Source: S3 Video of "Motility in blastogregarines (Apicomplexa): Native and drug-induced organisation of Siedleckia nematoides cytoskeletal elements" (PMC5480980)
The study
The authors film Siedleckia nematoides, a single-celled apicomplexan parasite from the intestine of the marine polychaete Scoloplos cf. armiger, and treat living parasites with drugs acting on microtubules or actin to ask what each contributes to movement. They also examine the cell cortex by electron and confocal microscopy.

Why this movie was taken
It belongs to the microtubule-drug series. The parasites are wild-collected individuals that have detached from the host tissue, in filtered seawater with 30 µM oryzalin, a microtubule-disrupting agent, for 20 min. Controls were kept in seawater or in seawater with matching DMSO. It is a single-panel, greyscale transmitted-light recording with no fluorescent marker. Two elongated cells are in view; the small round bodies are not identified. No clock or scale bar is visible, and the frame interval is not stated; many of the file's frames are repeats.

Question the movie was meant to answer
How do detached parasites move, if at all, after 20 min in oryzalin, and do the individual cells behave alike?

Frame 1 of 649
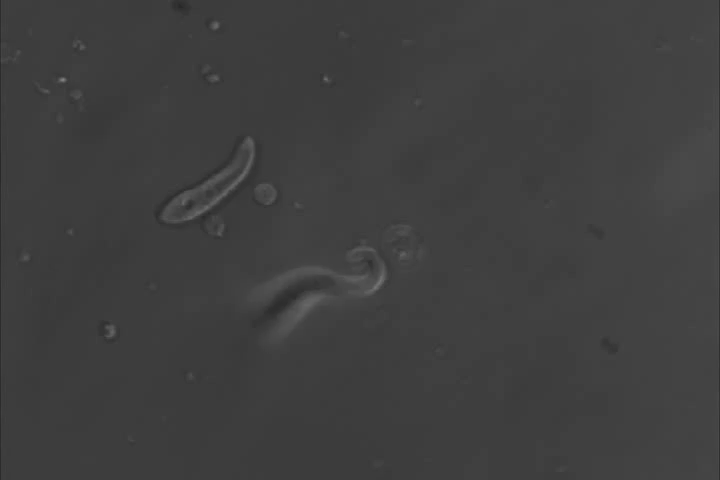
Siedleckia nematoides normally lives anchored to its polychaete host's gut lining, but these two cells are detached and free in seawater. Each is a single long cell wrapped in a pellicle, the plasma membrane over an inner membrane complex. Other work places layered longitudinal microtubules beneath it, together with actin and myosin. Unlike apicomplexan zoites, which glide along a substrate, this parasite is known to swing, twist, undulate and sometimes jerk. Such bending probably requires one side of the cortex to shorten relative to the other, with the microtubules serving as elastic rods, motor elements or both. Oryzalin binds tubulin and blocks its assembly, so the experiment asks how much bending survives 20 minutes of exposure, though stable cortical microtubules may resist it.

The cells already differ in posture. One is only gently curved, with a smooth outline and granular cytoplasm. The other has coiled its narrow end into a tight hook and tilted its wider part out of the focal plane, so its bend is three-dimensional. That cell can therefore hold strong local curvature in the drug, but one frame cannot tell active bending from a fixed contracture, or show that the straighter cell is immobile.

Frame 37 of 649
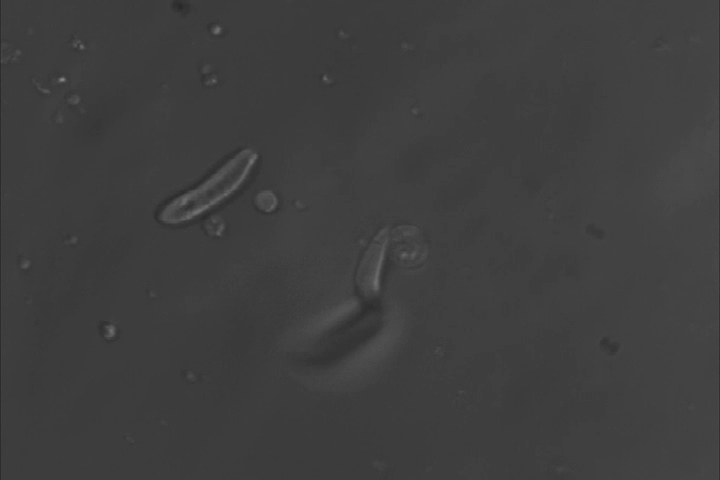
The hooked cell is actively bending, so its coil was not a fixed contracture. It held the hook at first while its wide part swung, then unrolled it. The narrow region is now nearly straight, and a sharp bend lies at mid-body, where the still out-of-focus wide part turns away. Curvature has thus been lost near one end and gained farther along, probably as cortical shortening relaxes in one region and begins in another. Elastic recoil of the pellicle and surviving microtubules could help open the hook, but would not readily explain the new bend. Nearby particles barely shift, so flow is an unlikely cause. Partway through the swing a row of regular dark bands shows along the wide part, perhaps internal bodies such as nuclei.

The second cell moves too, more modestly: it shortens by about 7% as its curved tip straightens, and the tip flares briefly into a small knob before turning blunt, while its wide end stays in place. Relaxation could explain the straightening. After 20 minutes in oryzalin, then, both cells can change shape but differ in amplitude. Whether their microtubules are intact cannot be seen here, and neither cell shows clear gliding.

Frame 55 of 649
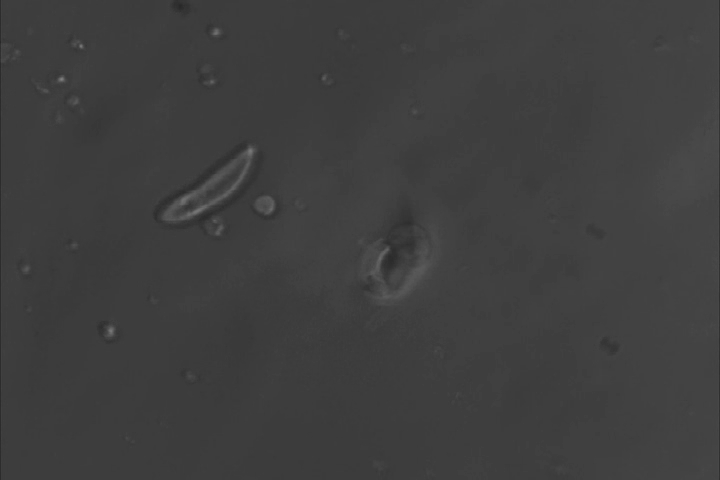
The more active cell is folding in depth, carrying its wide part from one side of the narrow region to the other. That part first foreshortens below the mid-body bend as it swings through the viewing axis. It then starts to rise beside the narrow end, its far end still out of focus. The narrow region bows inward too, so curvature now spreads along much of the body instead of staying at one bend. This probably reflects cortical shortening on the inner side spreading or shifting around the circumference, and an elastic pellicle alone would hardly drive so large a swing. The narrow end stays beside an unidentified granular round body, acting as a pivot, but attachment cannot be confirmed.

The second cell keeps its wide end in place while its blunt tip becomes pointed, either by reshaping or by a slight roll or tilt. Oryzalin has therefore not abolished large-amplitude bending in the first cell, and the difference between the two cells persists.

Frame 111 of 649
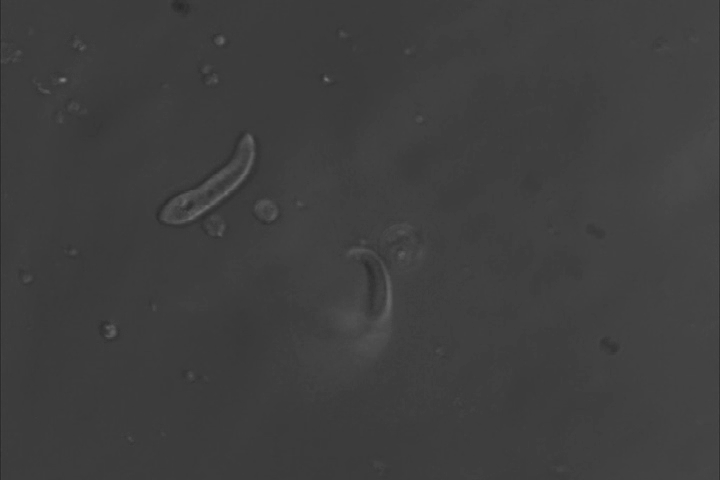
The more active cell reverses its fold, so its cortex can apparently relax one bend and form another within one cycle despite oryzalin. Its wide part first extends past the round body, making a deep U with the narrow part, and holds there briefly. It then foreshortens, swings back through the viewing axis and ends out of focus on the opposite side, while the narrow region arches and its tip hooks again. Recoil of the pellicle and any remaining microtubules could assist the unfolding, but the new arch and hook suggest renewed active shortening. The round body stays behind as the cell swings clear, so it is not carried along with the wide part.

The second cell keeps its wide end in place and its narrow third straight at first, then bends it sharply and mostly holds the curve. Relaxation alone now explains its movement less well: this cell probably bends actively too, but more locally. Neither cell shows clear gliding.

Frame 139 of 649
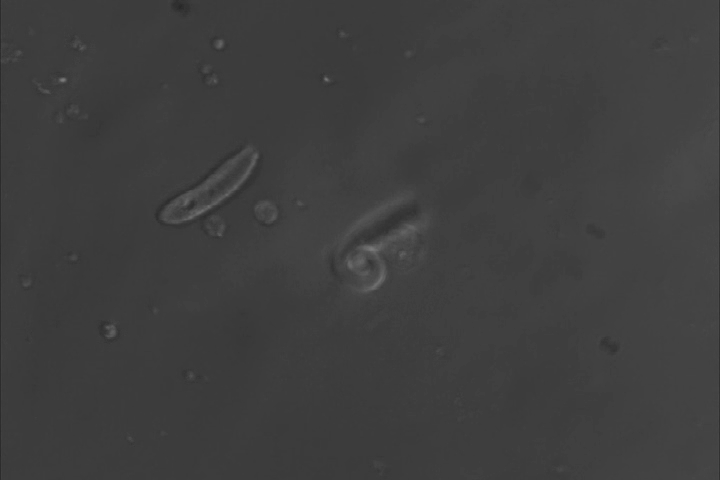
The more active cell winds its narrow half into a tight spiral, so its cortex can still sustain one-sided bending through more than a full turn in oryzalin. The arch keeps curving in the same sense and closes into a ring while the wide part swings rapidly around it to lie beside the round body. The wide part then slows, and the coil tightens around the tip. The wide part stays fairly straight and out of focus, so strong bending is regional and the coil probably rises out of the plane. Shortening probably persists along one cortical line of the narrow half; elastic recoil would not readily wind it up. Softening by microtubule loss could favour such tight coiling, but that is a guess without a control here.

The second cell gradually straightens its narrow third around a stationary wide end, perhaps by relaxation and elastic recoil after the earlier bend. Neither cell progresses: even the vigorous coiling stays local and produces no visible gliding.

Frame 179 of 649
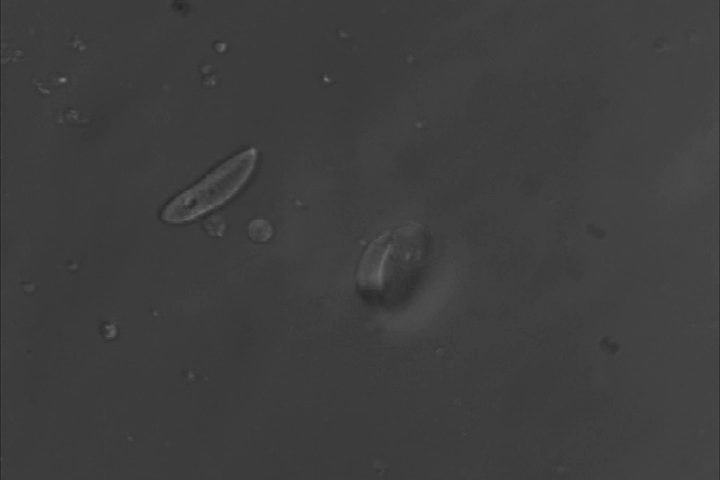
The more active cell releases its spiral and re-bends to the opposite side, so its cortex still switches curvature from one side to the other in oryzalin. The coil loosens progressively as the wide part swings away from the granular round body, then opens into a shallow arc. As the coil loosens, regular bands show across the free part. The wide part, now strongly out of focus, sweeps down and under, and the body ends as a compact fold over and below the round body. Stored elastic strain could power the uncoiling, but the renewed folding on the other side probably needs fresh cortical shortening.

Once uncoiled, the narrow end lies against the round body again, as it did before coiling. A loose round body between the cells shifts by about its own radius during the sweep, leaves focus briefly and then slows, probably dragged by fluid that the cell moves.

The second cell's tip changes from blunt to pointed again while its wide end stays put, by slight reshaping or roll. Neither cell shows clear gliding.

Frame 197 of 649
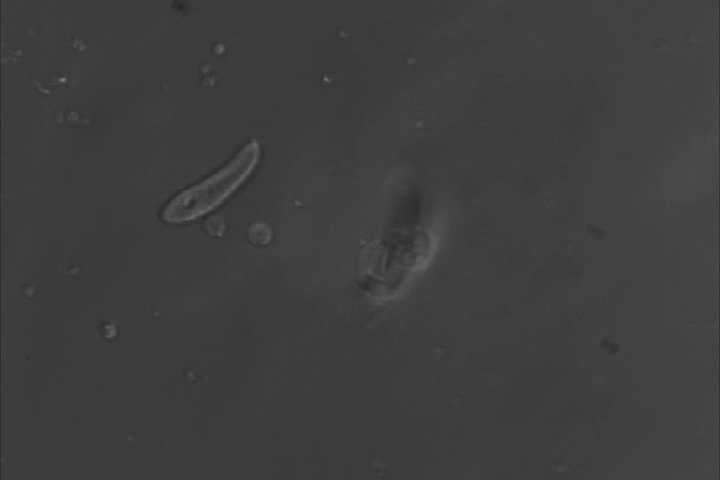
The more active cell completes its fold into a tight U, repeating a posture it held about 120 file frames earlier, so under oryzalin it can still return to a large bend after uncoiling. Its wide part sweeps from below the granular round body to beyond it, quickly at first and then slowly as it reaches the end of its stroke, while the narrow region stays put on the other side. The blurred wide part overlaps the still visible round body, suggesting that it passes at a different depth. Cortical shortening is probably concentrated on the inner side of the mid-body bend, and the slowing at the turnaround fits contraction meeting the stiffness of the bent pellicle and any remaining microtubules, though crowding of the folded halves could also limit the sweep.

The second cell barely changes until the end, when its narrow third bends quickly and its tip shifts while the wide end remains still. This renewed bend after straightening supports active but localised bending. Neither cell shows clear gliding.

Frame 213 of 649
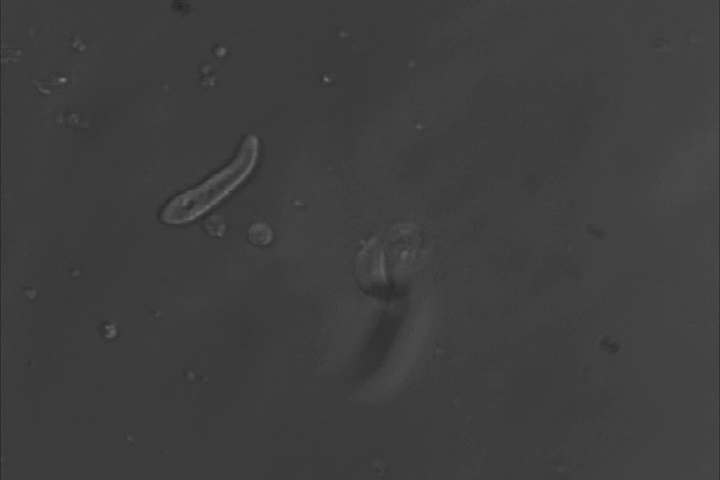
The more active cell reopens its U, swinging its wide part back through the viewing axis, so in oryzalin it can still release and reverse a mid-body bend. The wide part first foreshortens to a dark, end-on profile over the round body, then without a visible pause moves clear and extends to the opposite side, where it is still out of focus. Because the narrow region hardly moves, the motion is a hinge at mid-body rather than the whole cell tumbling. Relaxation of the shortened side and elastic recoil of the pellicle could drive much of this. The wide part now seems to curve opposite to the narrow region, however, hinting at shortening on the other side, though its tilt makes true curvature uncertain. The round body stays essentially in place.

The second cell lengthens and deepens the bend in its narrow third as its tip turns from pointed to blunt around a nearly stationary wide end. Its bending remains local, and neither cell shows clear gliding.

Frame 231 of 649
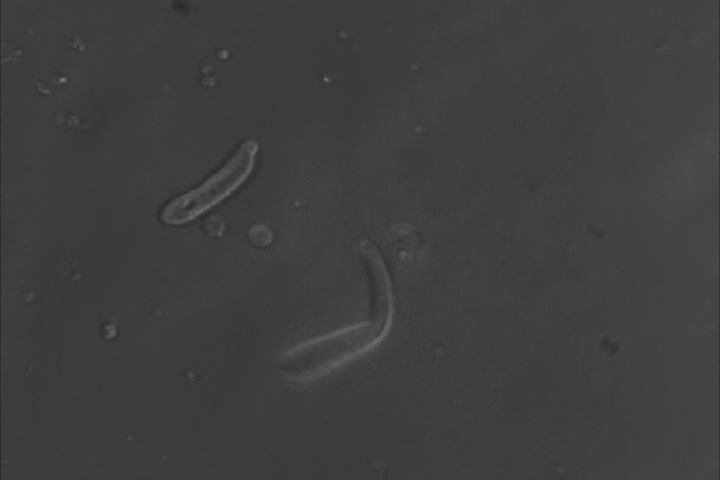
The more active cell swings its wide part up to the focal plane while holding a strong mid-body bend, so oryzalin has not removed its ability to bend in three dimensions. The wide part turns quickly away from the round body, slows, then turns further and sharpens. The narrow region lengthens in view, which must largely be its tilt decreasing rather than true elongation, and its tip stays beside the round body like a pivot.

With most of the body near focus, the bend shows a sharp crease on its inner side and a smooth outer contour, as expected if cortex shortens on the inside, although passive buckling could also crease it. The narrow region changes from bowing outward to bowing with the bend, so the opposed curvature I noted was transient or partly projection.

The second cell straightens its narrow third over a still wide end, and its tip again narrows into a small knob. A related Siedleckia has a club-like attachment tip, the mucron (PMC11500723), so this knob is probably the cell's front end. Neither cell clearly glides.

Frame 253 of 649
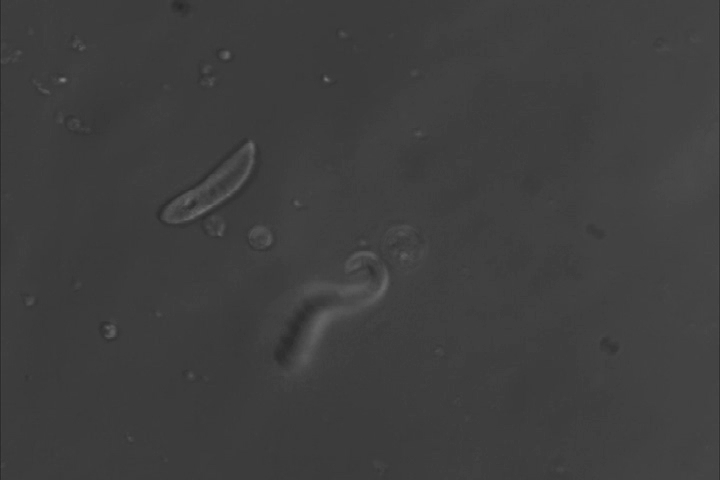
The more active cell passes from a single mid-body bend into an S, so under oryzalin it can apparently bend neighbouring regions in opposite directions at once. The narrow part curls quickly into a hook, turning the same way as the old crease, then tightens more slowly. Meanwhile the wide part tilts out of focus and curves the other way, and a regular row of dark spots shows along it, possibly nuclei. Two opposite bends probably need shortening on different sides of the cortex, or along a line that spirals around the body; recoil alone would hardly produce both, though tilt distorts the second.

As it curls, the narrow tip leaves its place beside the granular round body, while a small particle remains there. My pivot therefore looks like a temporary resting point rather than a firm attachment.

The second cell's knob gives way to a point and its narrow third curves slightly, while the wide end stays still. A knob that comes and goes fits a mucron turning or changing shape. Neither cell clearly glides.

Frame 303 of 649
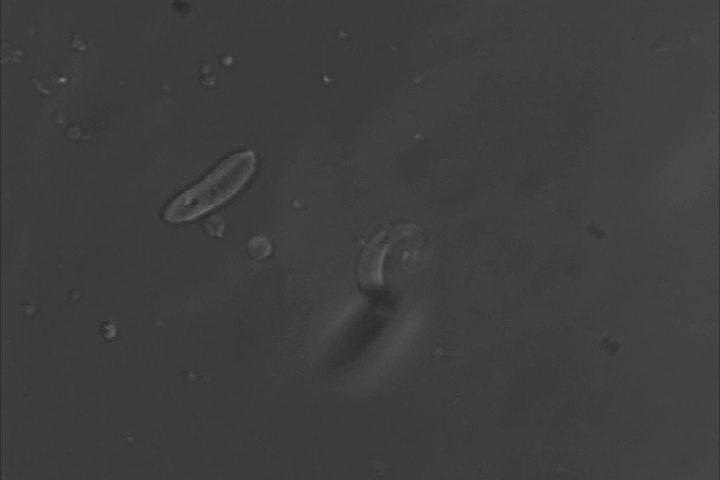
The more active cell unwinds its S and then reverses the curvature of its narrow region, so in oryzalin it can still shift bending from one side of the cortex to the other. The S changes little at first, then the wide part swings outward and the hook opens gradually into a J. The narrow region then straightens, leaving a sharp mid-body bend. Recoil of the pellicle and any surviving microtubules could power this opening, but the narrow region next bows the opposite way as the strongly defocused wide part swings back. Overshooting recoil is unlikely in such a viscous setting, so the reversal probably needs shortening on the opposite side, although axial twisting could contribute.

The narrow tip returns beside or over the granular round body, which fits a repeated resting place or a loose tether.

The second cell gradually straightens, shortens by several percent and broadens, its tip ending blunt over a nearly still wide end. The loose round body moves mainly as the active cell sweeps past, while particles farther away stay put, so the cell probably stirs it. Neither cell clearly glides.

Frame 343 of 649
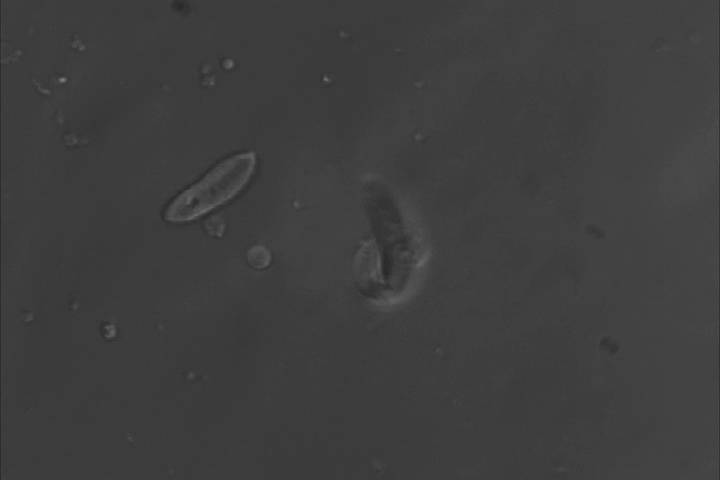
The more active cell folds its mid-body into a deep U for a third time, closely matching its first U about 260 file frames earlier, so its cortex keeps returning to this large bend in oryzalin. The free part foreshortens rapidly through the viewing axis, crosses over the granular round body and extends beyond it, while the other part hardly moves. The swing then slows into a smaller adjustment: the free end curls inward and rises toward focus, then straightens and leaves focus again. This sequence fits strong cortical shortening at the mid-body hinge followed by weaker, shifting shortening farther along, with elastic recoil perhaps aiding the final straightening. Near focus, the free end tapers to a point, so the width I gave it earlier was partly blur. Such a close match suggests a stereotyped stroke rather than random writhing.

The second cell shortens a little further and is now short and broad with a blunt tip. The loose round body near it drifts during and just after the swing while distant particles do not, so the active cell's stirring probably moves it. Neither cell clearly glides.

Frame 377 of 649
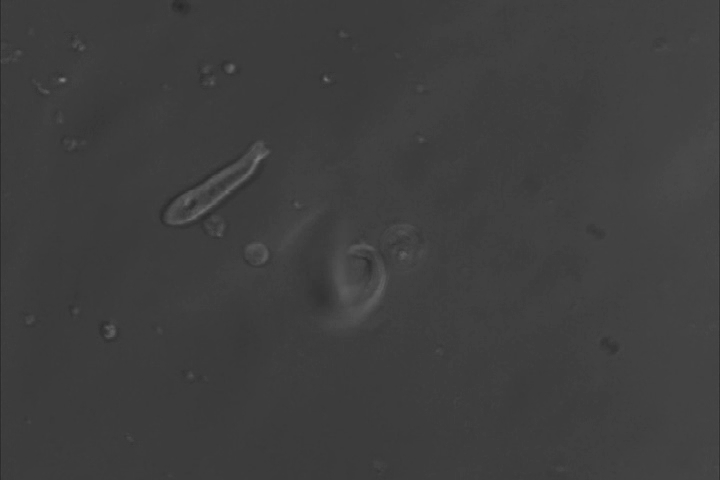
The more active cell undoes its deep U and folds again to the opposite side, so in oryzalin its cortex can still reverse a large bend within one stroke. Its free part first foreshortens gradually, then swings down through the viewing axis, exposing the granular round body still in place. The narrow region straightens and bows the other way as the free part moves across, then curls rapidly into a hook while the blurred free part rises on the far side. Elastic recoil could power the opening, but the reversed, tighter curl probably needs new shortening on the opposite side of the cortex.

The second cell lengthens by about 15% as its front half narrows, and its tip forms a knob that finally flares, while its wide end stays nearly put. Its projected area hardly changes, which favours true local extension; axial twisting of a flattened cell, bringing a thin edge into view, could add to the narrowing. The knob's return makes a real tip structure, probably the mucron, more plausible. Neither cell clearly glides.

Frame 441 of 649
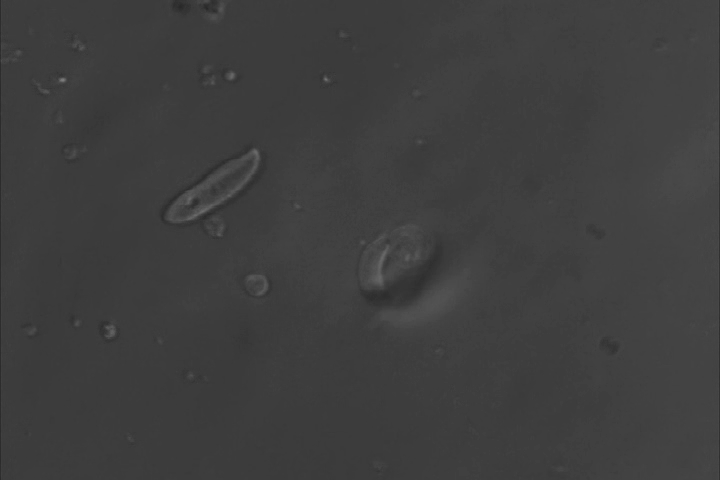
The more active cell winds its hook into a second tight spiral, releases it and folds the opposite way, repeating the coil it made about 256 file frames earlier, so in oryzalin its cortex can still repeat a full coil and reverse it. The narrow half coils rapidly as the free part swings up beside the granular round body, and the coil then holds before loosening. It opens abruptly into a shallow S while the blurred free part sweeps down, and the body finally bends around the round body. Recoil may drive the opening, but the reversed curl probably needs shortening on the other side of the cortex. During loosening, the free part again shows regular bands, the row of spots seen along it before, so these are more likely internal bodies such as nuclei than wrinkles.

The smooth round body shifts mainly during the sweep, so the cell's stirring moves it.

The second cell's knob disappears and its narrowed front half broadens as the cell shortens by about 8%, its wide end nearly still. Shortening with broadening fits mild contraction after extension, with some axial twisting possible. Neither cell clearly glides.

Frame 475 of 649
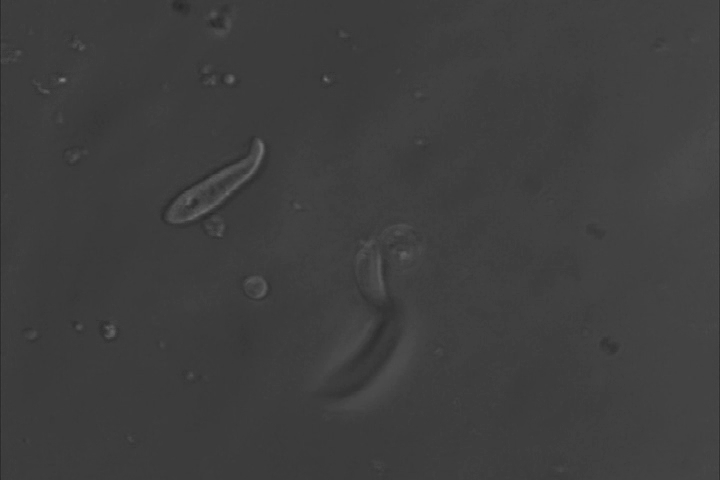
The more active cell again closes its mid-body into a deep U around the granular round body, then opens it into an S, so its cortex keeps repeating this large bend and release in oryzalin. Its free part first swings up past the round body and nearly stalls, probably as shortening on the inner side balances the stiffness of the folded pellicle. It then foreshortens through the viewing axis and sweeps rapidly down to the far side, still out of focus, while the narrow region stays in place. Elastic recoil could power much of this faster opening, but the free part ends curved opposite to the narrow region, which probably needs shortening on another side, allowing for tilt.

The second cell narrows its front third into a bent neck with a blunt tip and lengthens slightly, its wide end still. Narrowing again accompanies lengthening, which strengthens the case for mild local extension, though axial twisting remains possible. Neither cell clearly glides.

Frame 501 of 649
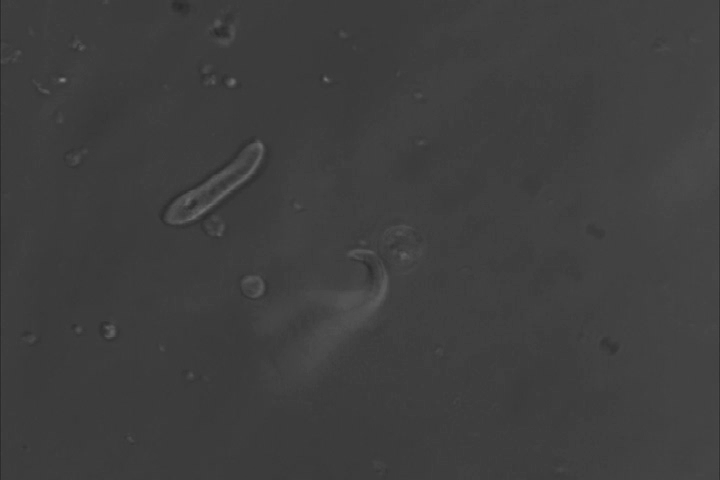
The more active cell converts its S into a single hook, so in oryzalin its cortex can still switch the bending side of one region while its neighbour swings in depth. The S opens slowly at first, then the narrow region straightens, bows the opposite way and curls into a hook that is still tightening. Recoil of the pellicle and any surviving microtubules could open the S, but the reversed hook probably needs new shortening on the other side. Meanwhile the free part straightens, nears focus and again shows evenly spaced marks, then blurs strongly with its dark centre turned pale, suggesting that it crossed the focal plane to the other side. The tip draws away from the particle beside the granular round body, again arguing against firm attachment.

The second cell gradually straightens and broadens its neck as its rear half slims slightly, its wide end nearly still. This fits axial twisting of a flattened cell, though cytoplasm shifting forward could look similar. Neither cell clearly glides.

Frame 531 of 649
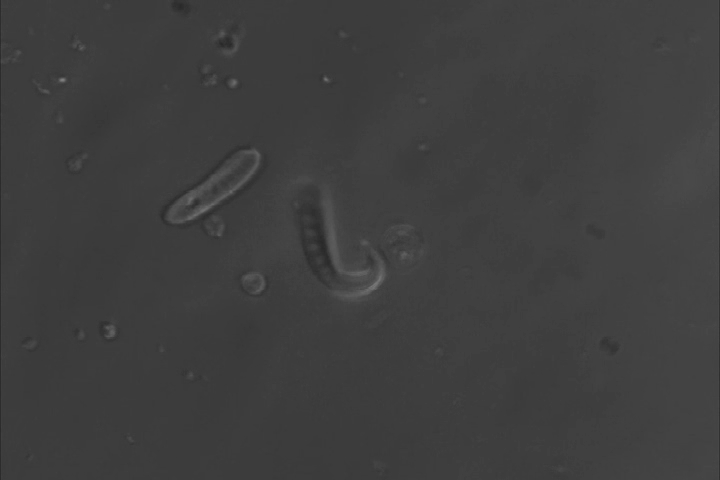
The more active cell winds its free part around the existing hook, so under oryzalin it can extend one bend along its length as well as reverse it. The blurred free part sweeps steadily from one side of the hook to the other and approaches focus. Meanwhile the tip's curl opens slightly and a sharper bend forms at mid-body, turning the same way. Cortical shortening has probably spread from the narrow region toward mid-body along one side. Recoil could loosen the tip but not readily create that new bend.

As the free part sharpens, its bands resolve most clearly into a row of evenly spaced spots. These are probably nuclei, since this species is known to be multinucleate with nuclei in a row, although granules remain possible. Untreated detached cells in the paper's seawater movie show a similar row, so it is not an effect of the drug. The spots lie toward the outer side of the bend.

The second cell gradually shortens by nearly a tenth and broadens toward a blunt tip while its wide end stays nearly put, fitting mild contraction, with roll or twisting still possible. Neither cell clearly glides.

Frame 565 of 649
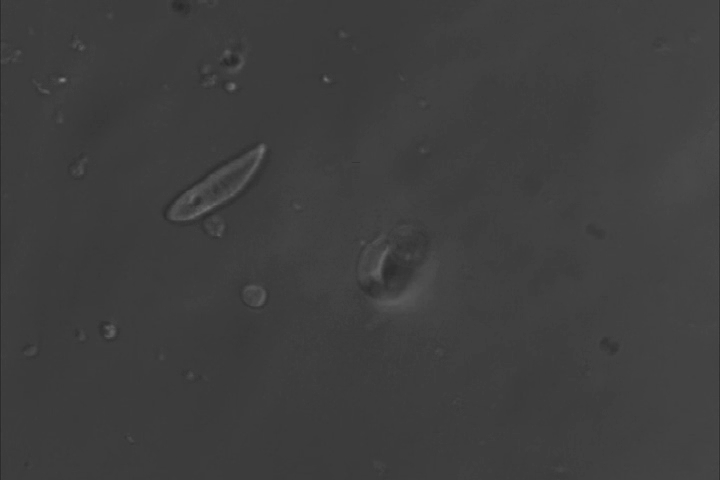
The more active cell releases its hook and bends the opposite way, so in oryzalin its cortex can still undo one large curve and build its mirror image in a single stroke. Its free part leaves focus while the hook opens in quick, continuous steps, laying the narrow region beside the granular round body as the free part sweeps below. The free part foreshortens and turns up beyond the narrow region, which now bows the other way in a compact fold over the round body. Recoil of the pellicle and any surviving microtubules could open the hook, but the reversed fold probably needs shortening on the opposite side. The smooth round body shifts mainly during this sweep, consistent with stirring by the cell.

The second cell stays blunt and short, then narrows quickly to a point and lengthens by nearly a tenth over a nearly still wide end. This again fits local extension, with axial twisting possible. The central row of spots inside it is especially clear while it is broad, which supports the nuclei interpretation. Neither cell clearly glides.

